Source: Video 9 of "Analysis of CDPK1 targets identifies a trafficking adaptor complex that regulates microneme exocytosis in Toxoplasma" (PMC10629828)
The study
The authors look for targets of the calcium-dependent kinase CDPK1 and test what one of them, HOOK, does. HOOK resembles adaptors that link cargo to dynein on microtubules in other organisms. Micronemes are secretory organelles of the parasite.

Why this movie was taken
It is the HOOK-depletion condition in a set of live recordings; companion movies show vehicle-treated parasites given DMSO or zaprinast. The parasites are tachyzoites growing together in a vacuole inside a human fibroblast. HOOK carries a degron tag (AID-HOOK), and auxin was given for 24 h to deplete it. The microneme membrane protein CLAMP is fused to mNeonGreen; this is the only marker. Zaprinast (500 µM), which leads to a rise in calcium inside the parasite, is added during the recording (at 30 s or 1 min; which one applies here is not certain). Single panel; colour appears to code fluorescence intensity, dark purple low to yellow high. Printed clock in seconds, 0 to 144 s. Scale bar 5 µm.

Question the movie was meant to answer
How is the CLAMP signal distributed within the parasites over time, before and after zaprinast, when HOOK is depleted?

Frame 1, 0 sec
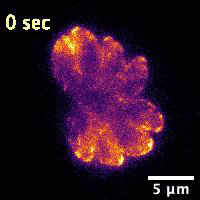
This vacuole holds a clone of tachyzoites, probably eight or so, packed as a rosette inside the fibroblast. In such rosettes the basal ends meet centrally near the residual body and the apical ends point outward. Each apical end carries the conoid, the tubulin-based opening through which micronemes discharge adhesins and invasion proteins such as CLAMP. From other work, a calcium rise activates CDPK1, and micronemes lying beneath the apical surface, along the cortical microtubules, are drawn to the conoid and fuse there. HOOK, a likely dynein adaptor and CDPK1 target, may link micronemes to that transport. With HOOK depleted, zaprinast will test whether rising calcium can still move them.

The parasites are now at rest, before the stimulus. CLAMP is already polarised: it fills the outward, apical half of most cells and fades toward the rosette centre, so HOOK loss has not erased apical-side storage. Within that half it is spread broadly, with brighter patches lining the rounded cell edges and streaks running basally along the flanks, as expected of micronemes under the cortex. A few tips are brighter, but most cells lack a single compact apical spot. The dark oval in one upper parasite is probably its nucleus or another organelle that excludes micronemes. Differences in brightness between cells may partly reflect how the optical plane cuts each one.

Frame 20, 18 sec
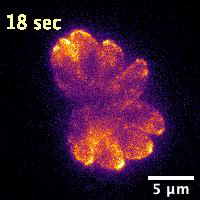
The parasites are still in their resting state, since either possible zaprinast addition time lies ahead, and the rosette keeps its arrangement with no cell gliding or leaving. CLAMP stays in the same apical halves and along the same flanks, so over 18 s the HOOK-depleted micronemes show no clear net transport toward the conoid.

The changes are local. The two upper-left parasites now have more distinct bright apical rims, and one lower parasite has a stronger patch at its tip, which was already bright at the start. The upper-right parasite shows its flank as a longer line. Because cell outlines and the dim central region change along with these patches, a slight tilt or drift through the focal plane probably explains most of this, although small microneme movements under the cortex are possible. This variation sets the baseline: a calcium response would have to exceed it.

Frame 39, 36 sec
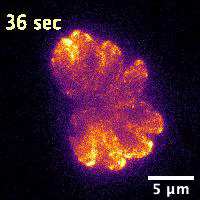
The HOOK-depleted parasites probably meet zaprinast in this interval, yet still hold CLAMP spread through their apical halves. At 30 s a diffuse glow rises inside and around them, about doubling the background outside the cells over its highest earlier level. The other zaprinast recordings with this clock show a step at 30 s too, while the vehicle recording has none, so the drug was most likely added then. The glow comes from the drug, the medium or focus rather than from CLAMP made in seconds.

The CLAMP pattern grows patchier: in the upper-left parasite it forms a bright patch at the tip with a streak running basally, a lower-left tip brightens, and in the bottom parasite the tip patch breaks into several clumps. The lower-right parasite shows CLAMP along its edge around a dimmer interior, as expected if micronemes sit under the cortex and the optical plane cuts through its core, perhaps its nucleus. That edge-lined pattern was already developing by 24 s, so tilt, focal drift or resting microneme movement is more likely than a calcium response.

At 36 s the parasites have had only about 6 s to respond. The clumping could be an early reaction, but it is not clearly beyond baseline. No cell glides or leaves the rosette.

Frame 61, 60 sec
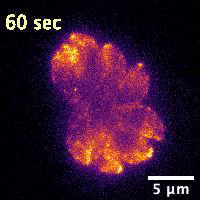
The HOOK-depleted parasites brighten a few apical patches briefly after zaprinast, then lose most of them, while some tips start to change shape. With addition probably at 30 s, they have now had about 30 s of drug. Around 48 s the upper-left parasite shows two compact bright patches, one near its edge and a stronger one well behind it; the lower-left tip carries a tight spot and the bottom parasite's clumps merge into one small spot at a narrowing tip. The gain in peak brightness is modest, roughly 10 to 20% relative to the cells. By 60 s the upper-left patches have spread into a broad cluster, the lower-left spot has become a flank streak and the rightmost tip dims; only the bottom tip and its lower-right neighbour keep clear spots. This may be a weak, short-lived gathering of micronemes, although tilt could contribute.

By 60 s the upper-right parasite has a small CLAMP-bearing knob at its apex. Calcium-driven conoid extrusion or the onset of motility probably explains the knob and the pointed bottom tip, with some micronemes reaching or already lying at the conoid. Most CLAMP still lies dispersed through the apical halves. The general dimming probably reflects bleaching, focus and fading of the diffuse glow, and does not by itself show CLAMP secretion. No parasite has left the rosette.

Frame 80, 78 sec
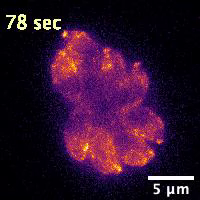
The parasites now look activated, about 48 s after the probable addition of zaprinast, and their tips are changing shape faster than their CLAMP is relocating. At the top, one apex pushes out from 66 s, and by 78 s it ends in a small bright spot clear of the cell body. The upper-right knob lengthens into a blunt finger, and the rightmost lower tip has gained a small point. Zaprinast inhibits phosphodiesterases and raises parasite calcium partly through PKG (PMC4850295); conoid extrusion and early motility probably drive these protrusions. The streak between the upper and lower right-hand parasites also swings to a diagonal, suggesting that the cells are shifting against each other.

Most CLAMP does not follow the tips. The upper-left cluster stays broad and well behind the edge, and the upper-middle streak becomes a thin tip with a clump behind it. Across the whole rosette the brightest regions stand out slightly less from the rest than at 60 s, so CLAMP is, if anything, spreading. The apical spots probably represent a minor microneme pool, consistent with impaired bulk transport in parasites that can still respond to the drug. No parasite has left.

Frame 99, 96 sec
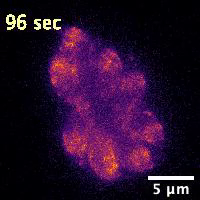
The activated parasites keep extending their apical ends while most CLAMP stays behind in the cell bodies. From 84 to 90 s, small CLAMP spots stand clear of several bodies: at the former upper-right finger, which already looks detached at 84 s and then fades, beside the bottom parasite, off its lower-right neighbour, and in the cleft between the upper and lower parasites on the left. A dim gap lies behind most of them. These probably mark micronemes or CLAMP at an extruded conoid, joined to the body by a narrow neck poor in micronemes, although material shed at the tip could look the same.

Between 90 and 96 s nearly all these spots vanish together and the cells appear as separate rounded profiles. The CLAMP signal of the bodies falls by only a few percent, in line with the slow decline before, so no sudden bulk loss of CLAMP accompanies the change. Parasites tilting or shifting out of the focal plane is the likeliest cause, and discharge of the small apical spots cannot be told from this. In this plane CLAMP remains as broad patches inside the bodies, notably along one side of the bottom parasite, consistent with poor bulk transport to the apex. The cells still hold together as a rosette, with no egress.

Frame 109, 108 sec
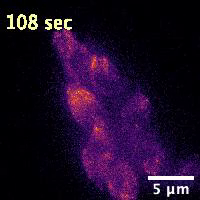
The activated rosette is now being pulled out of shape, first slowly and then faster. Most parasites shift together, by about 1 µm from 96 to 102 s and another 1.5 to 2.5 µm by 108 s, all away from the top parasite, which moves by less than 1 µm in each step. A dim, tapering stretch opens between it and its upper-left neighbour. Focus or stage drift alone would not stretch the group this way. Parasite motility is the likely driver, although contraction of the host cell could add to it. A faint extension beside the lower-right parasite at 102 s is followed by a dim profile beyond the cluster at 108 s, perhaps a parasite starting to leave; this is not yet clear egress.

CLAMP still has not gathered at the tips. The upper-left parasite carries it as a broad cap through the move, and the upper-middle region shows short paired streaks, perhaps micronemes along opposite flanks. Movement without bulk apical gathering fits a response that reaches the motor machinery while HOOK-dependent transport is impaired. Dimming in other cells may reflect a changed focal plane.

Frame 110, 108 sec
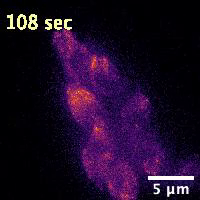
The parasites show no change here because no biological time has passed: the clock still reads 108 s and even the fine noise in the CLAMP signal is identical, so this is the same recorded moment repeated. The stillness therefore cannot be read as a pause in motility or as micronemes coming to rest.

The state of the system is as before. The HOOK-depleted rosette is stretched, and CLAMP remains a broad cap in the upper-left parasite, with short streaks and small patches elsewhere rather than a compact focus at each apex. Whether the dim profile beyond the cluster is a parasite leaving, and whether any CLAMP still reaches the conoid, can only be judged from later time points.

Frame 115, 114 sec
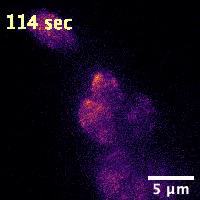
The top parasite now separates from the rosette: it moves outward while the remaining cells shift the other way, each by about 2 µm in 6 s. The tapering stretch that joined them at 108 s has given way to a nearly dark gap of about 3 µm. Host contraction or stage drift alone would hardly send neighbours in opposite directions, so actin-myosin gliding probably drives this, and the group is starting to disperse. At least one parasite can therefore still become motile after HOOK depletion; in other work, parasites lacking HOOK glide and egress less well but are not fully blocked (PMC10294612). No marker shows the vacuole or host membrane, so completed egress cannot be claimed.

The departing parasite carries CLAMP spread through its elongated body, although the printed clock hides part of its leading end. In the upper-left parasite the broad cap narrows to a compact patch with a weaker second patch beside it and dimmer signal along its flank, and the neighbouring streak rounds into a spot. Some micronemes may be gathering apically, but these cells also turned and dimmed, so a changed optical plane is equally likely. The faint profile beyond the cluster remains unresolved.

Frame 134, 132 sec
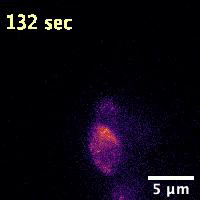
The top parasite completes its departure, travelling about 4 to 5 µm along its own long axis by 120 s (roughly 0.7 to 0.8 µm/s) and out of view by 126 s. This movement along its own axis fits actin-myosin gliding, so at least this parasite kept its motility despite HOOK depletion. Leaving the vacuole or host is now likely, though no membrane is labelled. The remaining parasites shift together by about 3 µm the opposite way, slowing from step to step, perhaps as the collapsing host or vacuole carries them, while their lower and right-hand neighbours leave the field or fade.

The parasite still in focus, now a clear oval, holds CLAMP mainly in the end facing its neighbour, probably the apical one. There it sharpens to a small peak at 120 s, becomes a cap at 126 s, when separate small patches also show on one flank and at the opposite pole, and by 132 s a broad band down one flank, with weaker signal toward the opposite end. The apical gathering suspected at 114 s therefore did not last, consistent with micronemes failing to concentrate stably at the conoid, although the cell also turns. The neighbour's spot fades as that cell dims, so focus may explain its loss.

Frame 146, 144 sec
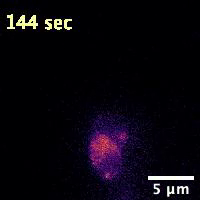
The remaining parasite stays nearly in place, drifting by 1 µm or less, and still does not hold CLAMP in one stable apical focus. Its flank band broadens by 138 s into a cap with an arm down the opposite flank, and by 144 s into a diffuse patch across that half of the cell. This looks like micronemes dispersed under the cortex, seen as the cell turns, rather than transport toward the conoid.

Two small spots stand apart at 144 s: one newly beside the cap, just off the cell edge, and one at the opposite pole, where weaker signal was already present. The first could be an extruded apex or another parasite's tip entering focus. The second makes the choice of apical end less certain. Both neighbours fade, probably through movement or focus.

Almost two minutes after the probable addition of zaprinast, HOOK-depleted parasites have changed shape and at least one has moved away, while most visible CLAMP stayed broadly distributed. Motility and lasting microneme gathering are thus separable here; this one vacuole cannot by itself show that the missing gathering is due to HOOK loss.

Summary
Tachyzoites store adhesins and invasion proteins in micronemes, which discharge at the conoid. From other work, zaprinast raises calcium partly through PKG (PMC4850295), and calcium activates CDPK1. HOOK, a likely dynein adaptor, may link micronemes to transport toward the apex; without it, other work finds disordered micronemes just below the apex and reduced secretion, motility and egress (PMC10294612).

Zaprinast was most likely added at 30 s, when a diffuse glow rises in and around the cells. The HOOK-depleted parasites kept their rosette, with CLAMP spread through their apical halves and along their flanks. A few apical patches brightened modestly around 48 s, and most had spread or faded by 60 s. From 60 to 90 s, apices formed knobs and points, probably through conoid extrusion and early motility, and some carried small CLAMP spots while most signal stayed in the bodies. At 96 s most spots vanished and the cells became rounded profiles, mainly a tilt or focus effect. By 108 s the group was stretched. One parasite separated at 114 s and was out of view by 126 s, probably gliding, and the others shifted the opposite way. By 144 s one parasite remained clearly visible, its CLAMP still broad. Activation and movement thus proceeded without lasting bulk CLAMP gathering at the apex.

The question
Largely answered for this vacuole up to 90 s. Before zaprinast, CLAMP is biased apically but dispersed, with patches at cell edges. Afterwards, most stays in the bodies: the brightest twentieth of the CLAMP area is about 2.0 times the typical level at 24 s, 2.1 at 48 s and 1.8 at 78 to 90 s, so CLAMP spreads slightly. A minority sits at small apical points (60–90 s). The compact patch at 114 s and peak at 120 s did not last.

The companions show what gathering looks like. In two vacuoles of the parental TIR1 line, with or without auxin, CLAMP condenses into compact apical spots 18 to 30 s after zaprinast, and the same ratio rises from about 2.4 to 3.3 and from 2.1 to 2.75. With vehicle instead of zaprinast, the AID-HOOK rosette stays intact to 144 s. The vehicle-treated AID-HOOK vacuole given zaprinast keeps its apical patches slightly better than this one, but its ratio also hardly rises (2.0 to 2.1). So the lack of gathering is not an effect of auxin alone, but a single vacuole per condition does not separate HOOK depletion from a partial effect of the tag or from cell orientation. Later frames are weakened by focus, tilt, dimming and parasites leaving view, and secretion cannot be measured here.

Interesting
1. Small CLAMP spots stand clear of several bodies at 78–90 s. They could be a microneme pool already docked at the conoid, needing little HOOK, or residual HOOK activity. Confidence is moderate for the spots, low for the cause. Image CLAMP with a conoid marker in three dimensions, and measure residual HOOK.

2. The first clear separation comes at 114 s, about 84 s after zaprinast, whereas the vehicle-treated AID-HOOK vacuole and the TIR1 vacuoles are already breaking up by 90 to 96 s. HOOK loss might delay departure by slowing adhesin release. Confidence is low with one vacuole each. Time egress across many vacuoles, with a calcium sensor and CLAMP imaged together.

3. Most parasites shift together by about 2.5 to 3.5 µm between 96 and 108 s, and the remaining group moves opposite to the leaver at 114 s. Basal connections, vacuole collapse or host contraction could couple them. The movement is clear, its cause a guess. Label the vacuole membrane, host membrane and parasite actin, and block gliding with cytochalasin D.

